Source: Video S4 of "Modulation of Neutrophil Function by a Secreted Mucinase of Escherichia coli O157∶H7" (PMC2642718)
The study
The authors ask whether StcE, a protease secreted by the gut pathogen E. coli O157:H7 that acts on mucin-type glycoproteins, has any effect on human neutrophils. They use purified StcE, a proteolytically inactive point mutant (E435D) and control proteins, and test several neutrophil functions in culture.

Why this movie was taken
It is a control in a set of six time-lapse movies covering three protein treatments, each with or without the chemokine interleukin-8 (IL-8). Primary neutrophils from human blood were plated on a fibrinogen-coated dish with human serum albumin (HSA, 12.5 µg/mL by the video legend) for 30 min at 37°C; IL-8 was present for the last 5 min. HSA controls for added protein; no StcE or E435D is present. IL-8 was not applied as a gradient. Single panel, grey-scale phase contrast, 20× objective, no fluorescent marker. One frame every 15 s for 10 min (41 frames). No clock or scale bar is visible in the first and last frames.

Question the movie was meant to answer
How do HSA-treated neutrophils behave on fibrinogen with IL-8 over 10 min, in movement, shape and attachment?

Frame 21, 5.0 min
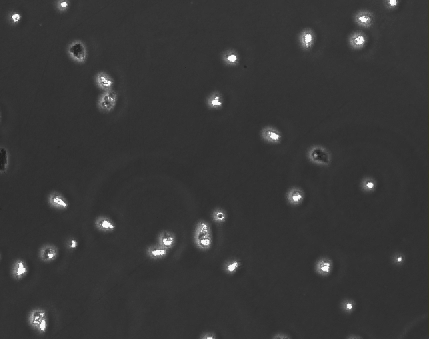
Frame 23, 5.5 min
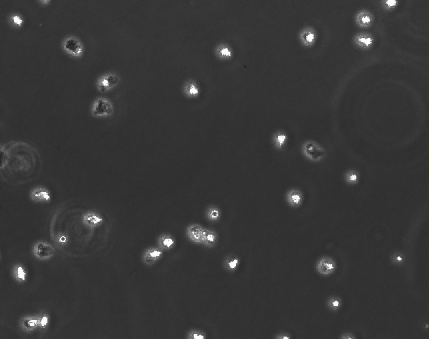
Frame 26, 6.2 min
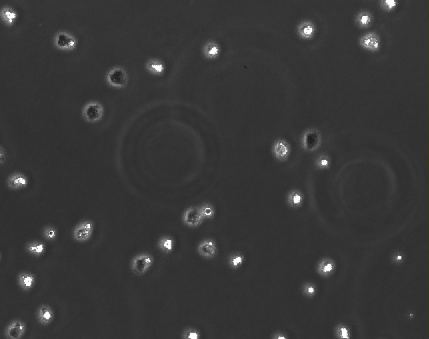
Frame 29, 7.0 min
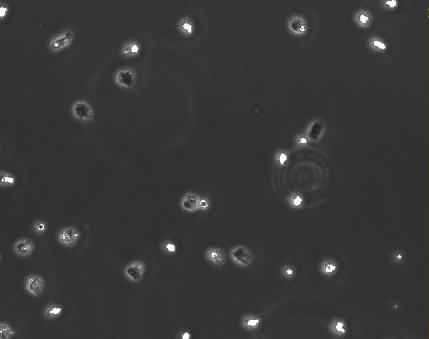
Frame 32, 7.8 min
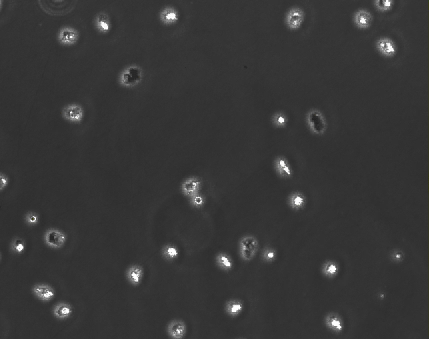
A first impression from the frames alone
A subset of compact neutrophils moves steadily against the drift for about five minutes. Seen: from about 5.0 min the lower cell of the upper-right pair moves right and down in small regular steps to 10.0 min. The cell just right of centre also moves mainly downward, and later right, from about 3.5 min until it touches a neighbour near 10 min. Over the same period small compact cells and a speck go left and upward. Both cells keep one heading through many frames and stay mostly bright and compact, so their motion cannot be passive carriage. The notes describe single opposing steps, not this persistence. Established: some leukocytes crawl upstream on certain integrin ligands under shear, while Mac-1-dependent neutrophil crawling is usually described as downstream or across flow. Inference: these cells either hold an internal polarity unrelated to flow or sense the weak flow and go against it. Sustained upstream crawling on fibrinogen would be unusual.

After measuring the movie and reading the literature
Some neutrophils crawl against weak drift, probably by chance
Two white blood cells do crawl steadily against a slow drift of loose particles, but only 7 of 23 moving cells headed upstream when about 6 are expected by chance, so this looks like ordinary random crawling, although a small flow-sensing minority could not have been detected.

Flow was neither controlled nor measured, so whether any cell senses it is untested. What can be tested is whether the two cells differ from their neighbours; they do not.

Seen. Neutrophils given IL-8 crawl on fibrinogen while small loose objects drift left and up at 1.7-7 px per frame. A fixed object stays put. Cell A, in the upper-right pair, moves 41 px over frames 21-41, 179 deg from the drift. Cell B, right of centre, moves 56 px, 143 deg from it, so obliquely upstream. A loose cell passes 30 px from B in the opposite direction. B ends against its neighbour; before frame 15 its identity is less certain.

Counts. Of 23 moving cells in frames 21-41, 7 head upstream, 7 across and 9 downstream. About 6 upstream are expected by chance, and 7 or more occur in 35% of random draws. A and B rank 14th and 6th of 23 in straightness. Heading correlation after three minutes is 0.50 for them and 0.55 for 16 other cells. In S1, without IL-8 and with faster drift, 4 of 20 go upstream.

Against this reading. The count would detect an oriented subset of 20% only 34% of the time, and of 50% in 92%, so a small minority is not excluded. In frames 1-21 headings lean downstream (p=0.009; 0.065 without straight downstream tracks). A shuffled-turn walk underpredicts straightness for the whole population. S5 leans along its two tracers (p=0.025); S2 and S3 show no bias, also with two tracers each. No movie shows an upstream excess.

Source paper. The authors call the movement non-directional and random. The Figure 6A HSA + IL-8 graph matches Video S4 upside down, by eye, and has paths matching both cells. Drift is not discussed in the passages found. The three supplementary figures hold no migration data.

Literature. The nearest opened paper reports neutrophils going downstream on ICAM-1 under strong flow, and upstream with Mac-1 blocked. Multi-minute persistence without a cue is known: 278 s is cited for neutrophil-like HL-60 cells. What remains is only a heading count on fibrinogen in incidental drift, and it shows no upstream excess.

Conclusion. Persistent random crawling is enough for these 23 cells (about 85%); internal polarity as its cause is inferred. Upstream sensing by a minority is about 5%. Repeating at zero and reversed flow would decide.

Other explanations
1. Upstream flow sensing by a minority: about 5%. For: A is 179 deg and B 143 deg from the drift for five minutes. Against: 7 of 23 upstream in S4 and 4 of 20 in S1, no excess; where a bias appears it is downstream. Not excluded for a subset of 20% or less. Shear is unmeasured; I judge it far below the 8 dyn/cm2 or 800 per s of published work.
2. Local attraction or contact, e.g. B moving to its neighbour: about 5%. For: B ends touching it. Against: one contact only; A has no visible target. Untested.
3. Motion biased by carriage, tracking error or an unseen cue in the dish: about 5%. For: B's contact at frames 13-14, tracker swaps, and the early downstream bias. Against, for A and B in frames 21-41: isolated cells, fixed object still, tracer moving the opposite way.

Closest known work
Nearest: PMC10651737 (opened), review. Neutrophils on ICAM-1 go downstream at 8 dyn/cm2, and upstream only with Mac-1 blocked. Same: primary neutrophils scored against flow. Differs: controlled flow and ICAM-1; here fibrinogen and incidental drift.
PMC2642718 (opened): same movie and paths plotted as random migration; heading against drift not analysed.
PMC10646312 (opened): Naegleria; cites 278 s persistence for neutrophil-like HL-60 cells. Same: multi-minute persistence without a cue. Differs: other cells.
PMC2358978 (not opened; abstract only): persistent motion of amoebae without signals.
Left as new: only the heading count against incidental drift on fibrinogen, which shows no upstream excess.

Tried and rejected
Loose linking swapped cells at contacts; linking was tightened and the 3/9 contact split at frame 15. A check's count of 24 included a loose-object track and was replaced by 23. Shuffled-turn walk: failed for most S4 cells, so not used as the null. S5 and S6 straightness (median 0.42 and 0.45) rejected as no-flow controls because protein treatment differs. S2, S3 and S5 as heading controls: two tracers each, weak. Positive control: the method finds small-object drift, R=0.82 in S4 and 0.68 in S1. Literature searches found no closer case.

